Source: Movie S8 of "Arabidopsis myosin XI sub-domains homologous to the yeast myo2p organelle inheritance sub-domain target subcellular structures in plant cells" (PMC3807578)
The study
The authors fuse YFP to a 42-amino-acid piece of the tail (the PAL sub-domain, no motor) of Arabidopsis myosin XIs, express the fusions transiently in Nicotiana benthamiana leaf epidermal cells by agroinfiltration, and examine where they go and whether they affect organelle movement.

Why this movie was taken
The listed caption describes leaves infiltrated with three strains together, carrying YFP::PAL of XI-H, XI-I and XI-K; 25 frames, 0.2 s apart, spinning disc confocal, 60X. Not every cell expresses every construct. Identity is unsure: the caption mentions only YFP, but the frames show red as well as green/yellow, and about 19 distinct frames. Related movies add a red mCherry marker for Golgi or mitochondria (YFP shown yellow), or show mCherry-Golgi alone (20 frames, 3 s apart). What the colours report here, and the interval, are therefore not certain. Single panel; no clock or scale bar visible.

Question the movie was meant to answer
Do the labelled structures in these cells change position over time, and how much?

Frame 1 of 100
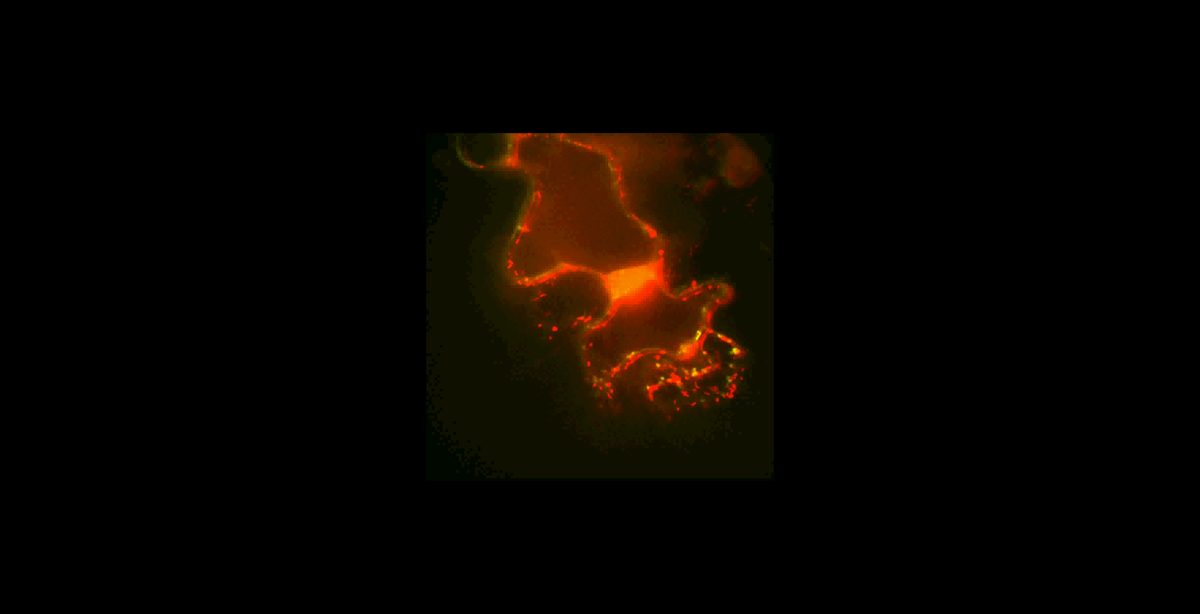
A lobed leaf epidermal (pavement) cell fills most of this view. Its large central vacuole presses the cytoplasm into a thin layer along the wall, seen here as a narrow, organelle-studded rim around a dim interior. In such cells, myosin XI motors normally walk along actin bundles, and the cytoplasm and its organelles stream with them, spreading material through a cell too large for diffusion alone. The PAL fragment comes from the cargo-binding tail and lacks a motor, so in excess it could occupy docking sites and slow transport; whether organelles still move is the question.

At this moment cytoplasm is pooled across the cell's narrow waist, where both signals are strong and diffuse; it probably surrounds or includes the nucleus, which small fusions can enter, though no nuclear outline is resolved. In the lower lobe the focal plane probably grazes the cortex, exposing a mesh of strands carrying many dots and short rods. Most carry the second signal, perhaps an mCherry marker of Golgi or mitochondria, while fewer, often adjacent bodies are rich in the probable YFP fusion. Beads lined up along strands suggest actin tracks, but one frame cannot show whether they are moving.

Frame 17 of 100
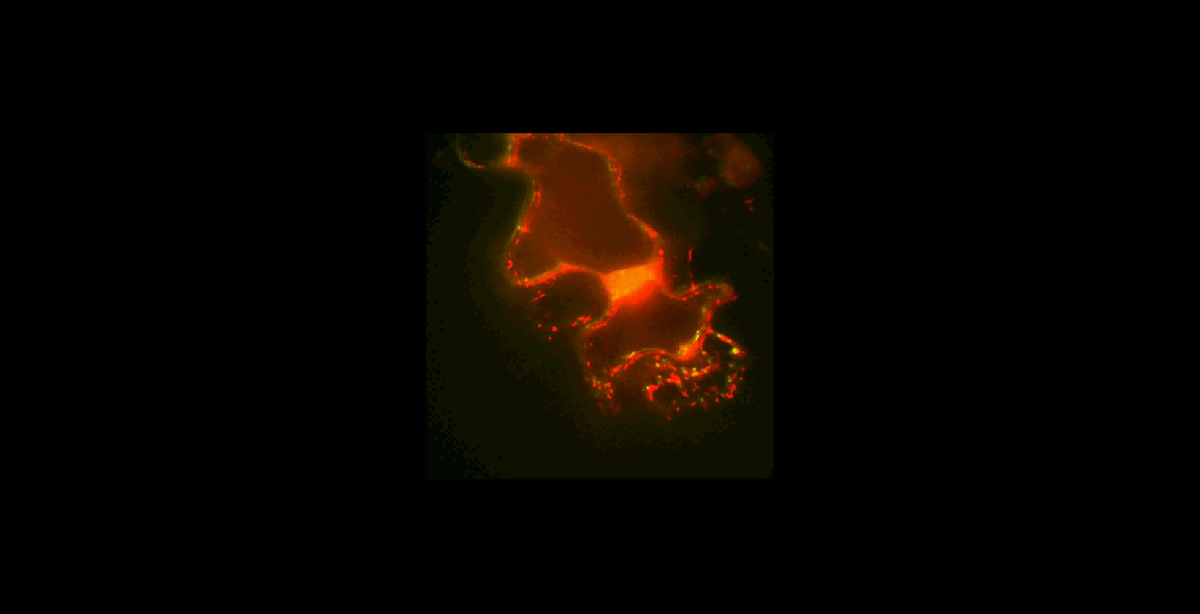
Most labelled organelles hold their places, so over this interval the cell shows no bulk stream carrying its cytoplasm along. Dots and rods along the rim, and most of the clusters in the lower lobe, keep the same neighbours, and the cytoplasm at the waist keeps its shape.

Movement is local and selective. Beside the right-hand lobe, bodies carrying the second signal appear along a thin, straight line that was barely visible before, first faintly and then as a bright short rod. They may be travelling along an actin-supported strand or rising into focus. Near the lower lobe, a compact YFP-rich rod becomes a dimmer, longer row of beads along the rim, suggesting slight separation or tilting.

Such stillness would fit tail fragments blocking myosin XI, but without a control cell it cannot show this. Only a few distinct exposures separate these views: at 0.2 s each, even active organelles might shift little; at 3 s, the stillness would be striking.

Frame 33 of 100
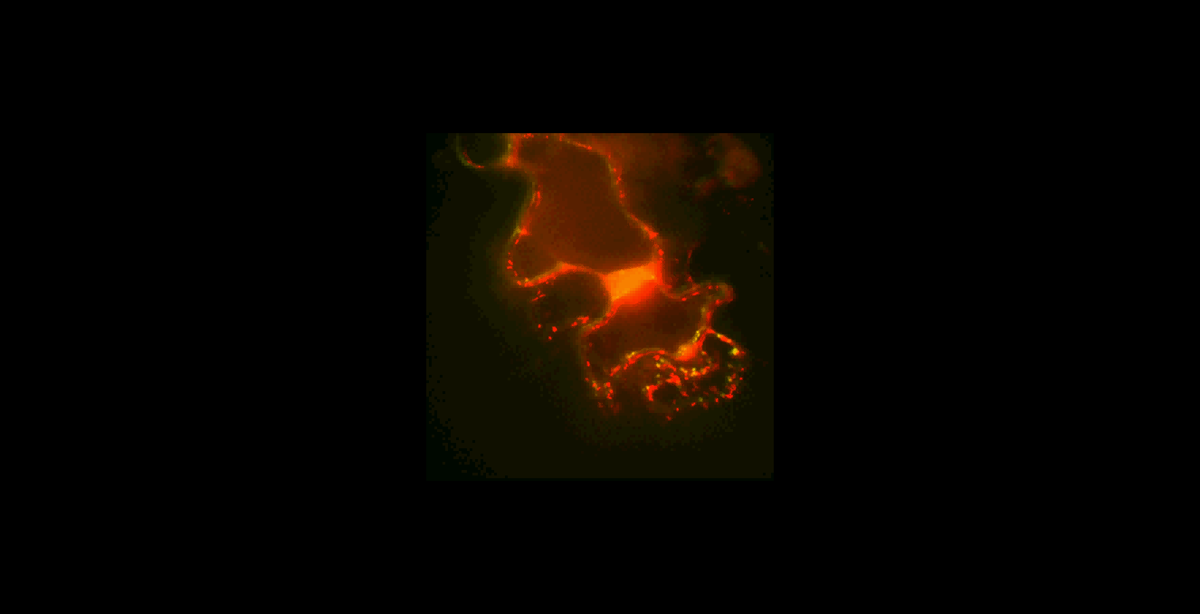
Most labelled organelles stay parked while a few sites remain mobile, so the contrast seen earlier now looks like a lasting state. The cytoplasm at the waist keeps its outline and most lower-lobe bodies keep their places, probably tethered or crowded in the cortex, not carried by streaming. The stillness is not complete. A cytoplasmic thickening on the left rim, with a YFP-rich body beside it, begins to creep along the wall by about 1 µm if the visible cell is about 100 µm long. In the lower lobe, one YFP-rich cluster brightens by about a fifth as a neighbouring one dims, so material may be gathering there, or the focus may be drifting.

The strand beside the right-hand lobe remains active: its bright rod gives way to a thin, bowed line, then to faint beads along a shifted path. The line outlasting its cargo supports a flexible cytoplasmic strand, probably built on actin, though the rod could have left along it or simply dropped out of focus. Farther out, apparently in another cell, a forked cluster fades and leaves a few scattered dots, so either its organelles dispersed or the cluster left the focal plane.

Some motility therefore probably persists. Partial myosin inhibition, other myosins or passive jostling could each explain it.

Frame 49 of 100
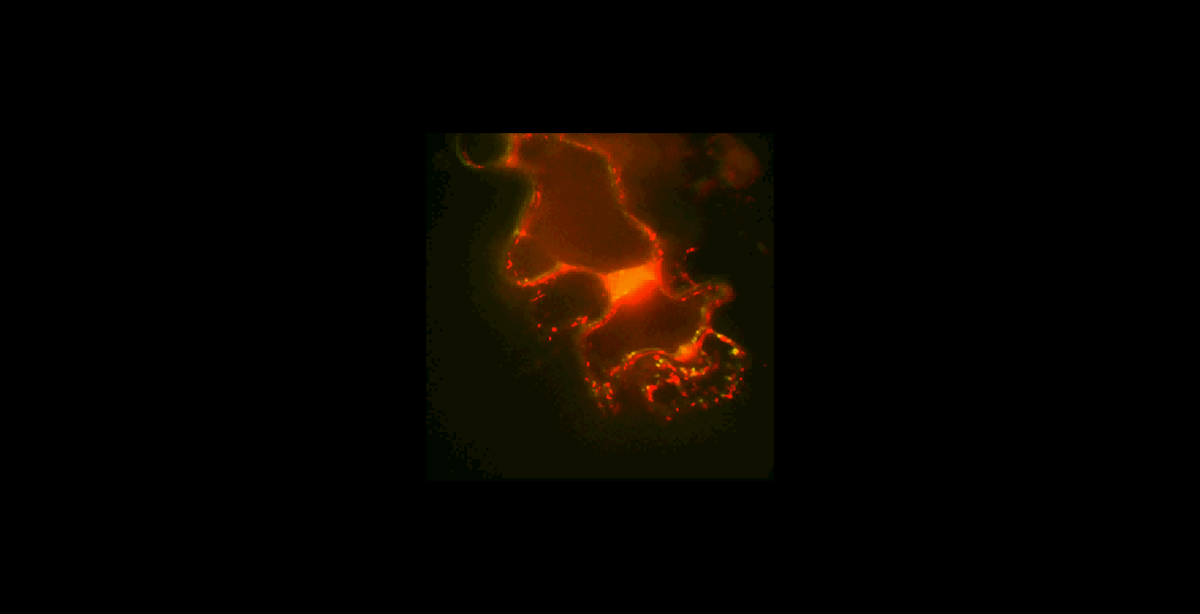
The mobile strand again reshapes and changes its load while nearly all other organelles stay parked. Its thin, bowed line first persists with little cargo; then a compact body carrying the second signal shows at its outer end and becomes a brighter, outward-tilted pair, as the middle of the line fades. Beads also gather at its base near the right-hand lobe. Cargo may be moving along an actin-supported strand that is itself swinging, but bodies rising into focus would look similar, and no single body can be followed from end to end.

The thickening on the left rim of the main cell creeps a little farther along the wall, and the same YFP-rich cluster in the lower lobe keeps brightening, so slow change continues there without any visible stream.

The strand lies outside the main cell's clear outline and could belong to a neighbour. That matters because cells differ in which constructs they express: the mobile bodies show little YFP, whereas the lower-lobe clusters, which barely travel, include YFP-rich bodies. The contrast might therefore reflect fusion dose, though cortical tethering remains equally possible.

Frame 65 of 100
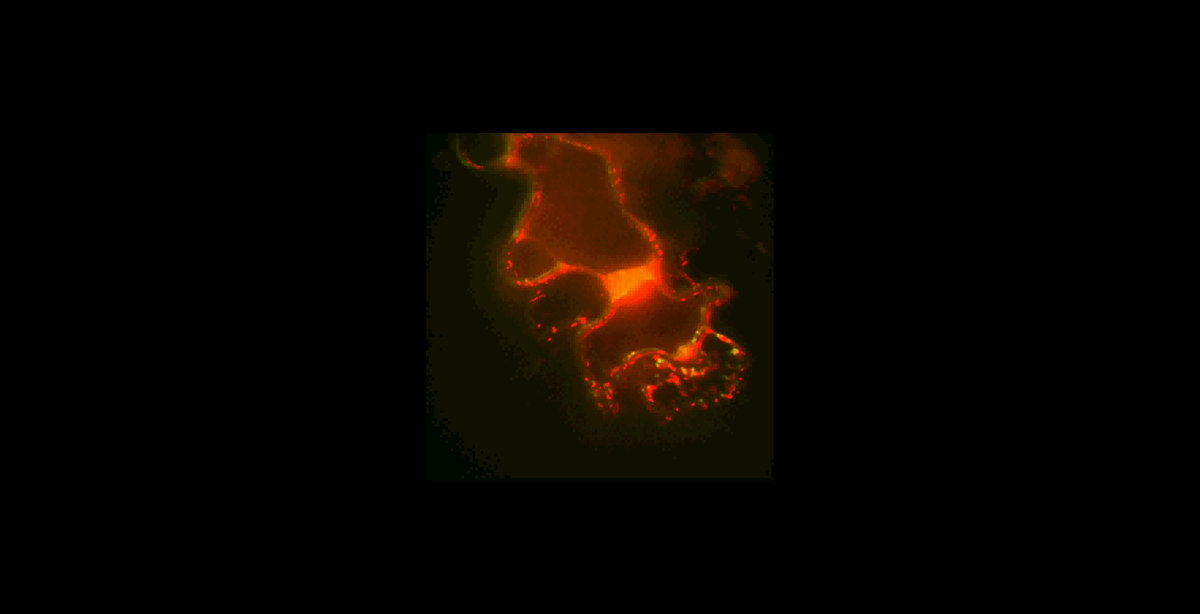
Along the mobile strand, the outer pair of organelles now appears to travel back toward the main cell. In successive exposures it draws inward, lines up along the strand and ends about three single-body lengths farther in, leaving faint dots behind. The steps are uneven, two long and then one short, but all lead the same way, which favours transport along actin, probably by a myosin, over bodies rising into focus at random. A strand swinging or shortening with its cargo attached could still do this. At the strand's base, separate beads give way to a straight, thin line, perhaps a stretched or realigned strand.

Most rim organelles and lower-lobe bodies barely shift. The creeping thickening on the left rim reaches a rod that has stayed still ahead of it, and the YFP-rich cluster in the lower lobe brightens further.

If the visible cell is roughly 100 µm long, the pair moved about 5 µm in three exposures: near 8 µm/s at 0.2 s each, or about 0.5 µm/s at 3 s. Golgi in control cells of this species averaged 1.1 µm/s (PMC4591342), so the first would be very fast and the second slow. Motility survives locally, though the timing leaves unclear whether it is impaired.

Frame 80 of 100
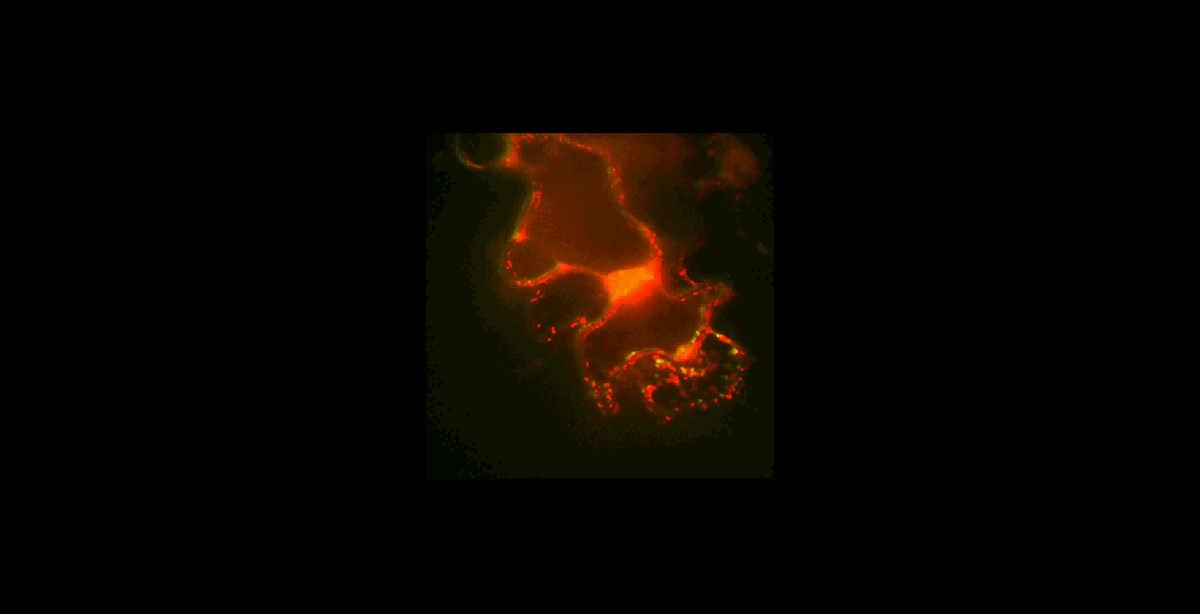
The organelles on the mobile strand keep travelling inward, so the motion begun earlier now looks like a sustained run. The leading body, rich in the second signal, advances in the same direction but in uneven steps, long, short, then long, until it meets the basal part of the strand, where the thin line gives way to separate beads. Uneven steps would suit a motor run broken by brief pauses. The base stays put as the body nears it, which favours cargo carried along actin, probably by myosin, over the whole strand swinging. A shortening outer strand could still pull the body in.

If the visible cell is about 100 µm long, the run covers roughly 3.5 µm in three exposures: around 6 µm/s at 0.2 s intervals, high for leaf organelles, or about 0.4 µm/s at 3 s, which would be slow.

In the distant cell, a faint patch condenses and then thins. On the main cell's right rim, a cytoplasmic thickening loosens into a row of beads leading toward the waist, while the left-rim thickening creeps on and overlaps the rod ahead of it. Most other rim and lower-lobe organelles, including most YFP-rich bodies, barely shift, so fast motility stays local, and this movie alone cannot show whether PAL causes that.

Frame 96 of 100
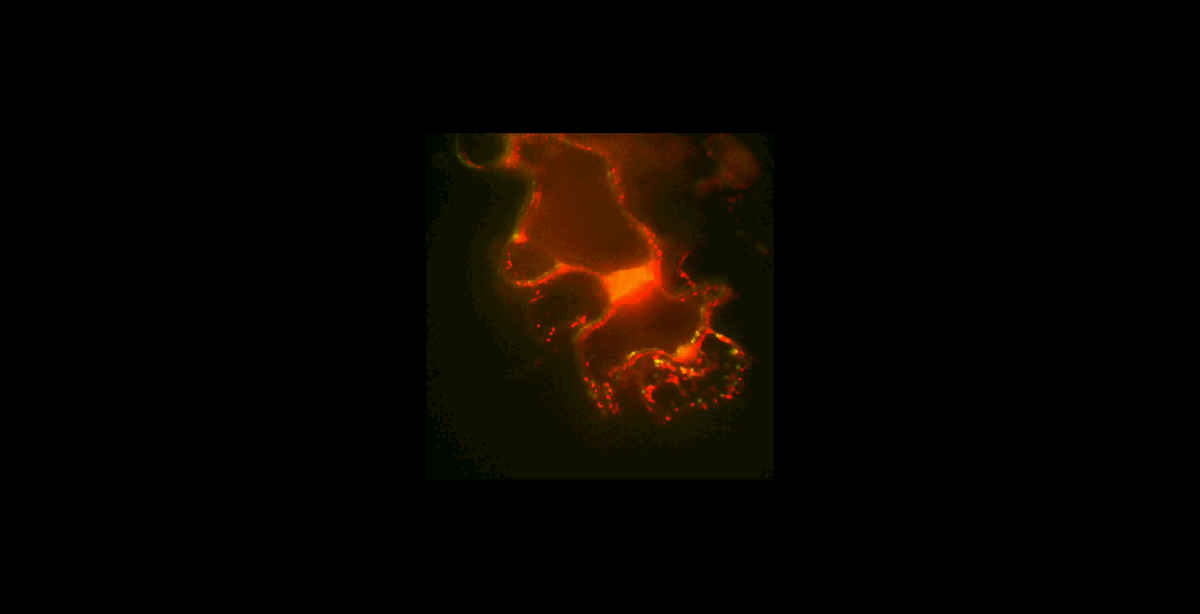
The inward run has ended: the leading organelle on the mobile strand now stays parked near its base, shifting by less than its own width. Runs broken by pauses are typical of leaf organelles on actin. This body has probably detached from its motor, reached a crowded junction or become tethered, and one stop cannot distinguish these. Farther out, separate faint beads give way to a thin, bent line joining the parked body, so the outer strand persists. That weakens the alternative that its shortening pulled the organelle inward, although the line could have moved back into focus.

Just outside the left side of the main cell's outline, one elongated body resolves into two touching beads, probably neighbours slipping apart or tilting, or less likely one organelle dividing. In the distant cell, faint bodies shift slightly. The left-rim thickening creeps only a little farther, and the YFP-rich cluster that had been brightening in the lower lobe levels off. Other rim organelles and most lower-lobe bodies hold their places.

Most labelled organelles that can be followed therefore stay close to where they began, with fast motility confined to a few sites and slow creep along the rim; without a control or a secure interval, PAL inhibition remains possible but unproven.

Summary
In leaf epidermal cells, a large vacuole confines the cytoplasm to a thin layer and a few strands, along which myosin XI normally hauls organelles on actin. PAL fragments lack a motor, so an excess might compete for docking sites. Here most labelled organelles that could be followed stayed close to their starting positions, and cytoplasm at the cell's waist stayed put. The clearest exception was a strand beside the right-hand lobe, perhaps in a neighbouring cell. It gained and lost organelles through frames 17–49. One organelle or pair then apparently ran inward in uneven steps until about frame 80 and paused by frame 96, probably carried by myosin, while a line remained beyond it. Gradual change ran alongside: a thickening on the left rim crept along the wall, one on the right rim loosened into beads, and in the lower lobe one YFP-rich cluster grew about 2.5-fold while bodies near it faded. The 19 distinct exposures span 3.6 s at 0.2 s intervals, or nearly a minute at 3 s.

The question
The movie partly answers it. Some labelled structures move, but most shift by about a body width or less. Taking the visible part of the main cell as about 100 µm long, roughly half of the bodies carrying the second signal could be followed throughout; they shifted by a median of about 0.4 µm, and nine in ten by under about 1.2 µm. The rest faded, merged or moved too far to follow, so this favours still ones. Frames 1, 33 and 96 show the largely stable rim; frames 49 and 80 show the clearest displacement. The strand organelle travelled roughly 8 µm between those two frames: about 7 µm/s at 0.2 s intervals, or under 0.5 µm/s at 3 s. Golgi in control cells of this species averaged 1.1 µm/s (PMC4591342), which would carry them about 4 µm in 3.6 s, so most bodies here look slow at either interval, although organelles that happen to be paused look the same. The shorter interval is more likely, because the 3 s recordings from this study that were compared carry a clock and scale bar and this one does not. Focus changes could explain some appearances and losses. Without a matched control cell or certain marker identities, the movie cannot show that PAL causes the stillness.

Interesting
1. The mobile strand carries little YFP, whereas clusters that barely travel include YFP-rich bodies. Fusion dose might set motility, but cortical tethering or different cells could explain this; confidence is low. Plotting organelle speed against YFP level per cell, with YFP-only controls, would test it.

2. The thickening on the left rim, with an adjoining YFP-rich body, moves along the wall by about 3 µm, nearly all of it after frame 17, while dots farther along stay put. The whole view drifts by only about 0.5 µm, so sideways drift does not explain it. At 0.2 s intervals this is about 1 µm/s, within normal organelle speeds; at 3 s it is a slow creep. Cytoplasm may therefore keep flowing where single organelles barely travel. I am fairly sure of the shift, less so of its cause, since focus may contribute. Z-stacks with labelled actin, with and without latrunculin, would help.

3. Many YFP-rich bodies sit beside, not on, bodies carrying the second signal, probably an mCherry Golgi or mitochondrial marker. PAL may mark another compartment or a docking site; confidence is low, because sequential channel capture could offset moving bodies. Simultaneous two-channel imaging with Golgi, mitochondrial and peroxisomal markers, one PAL at a time, would tell.

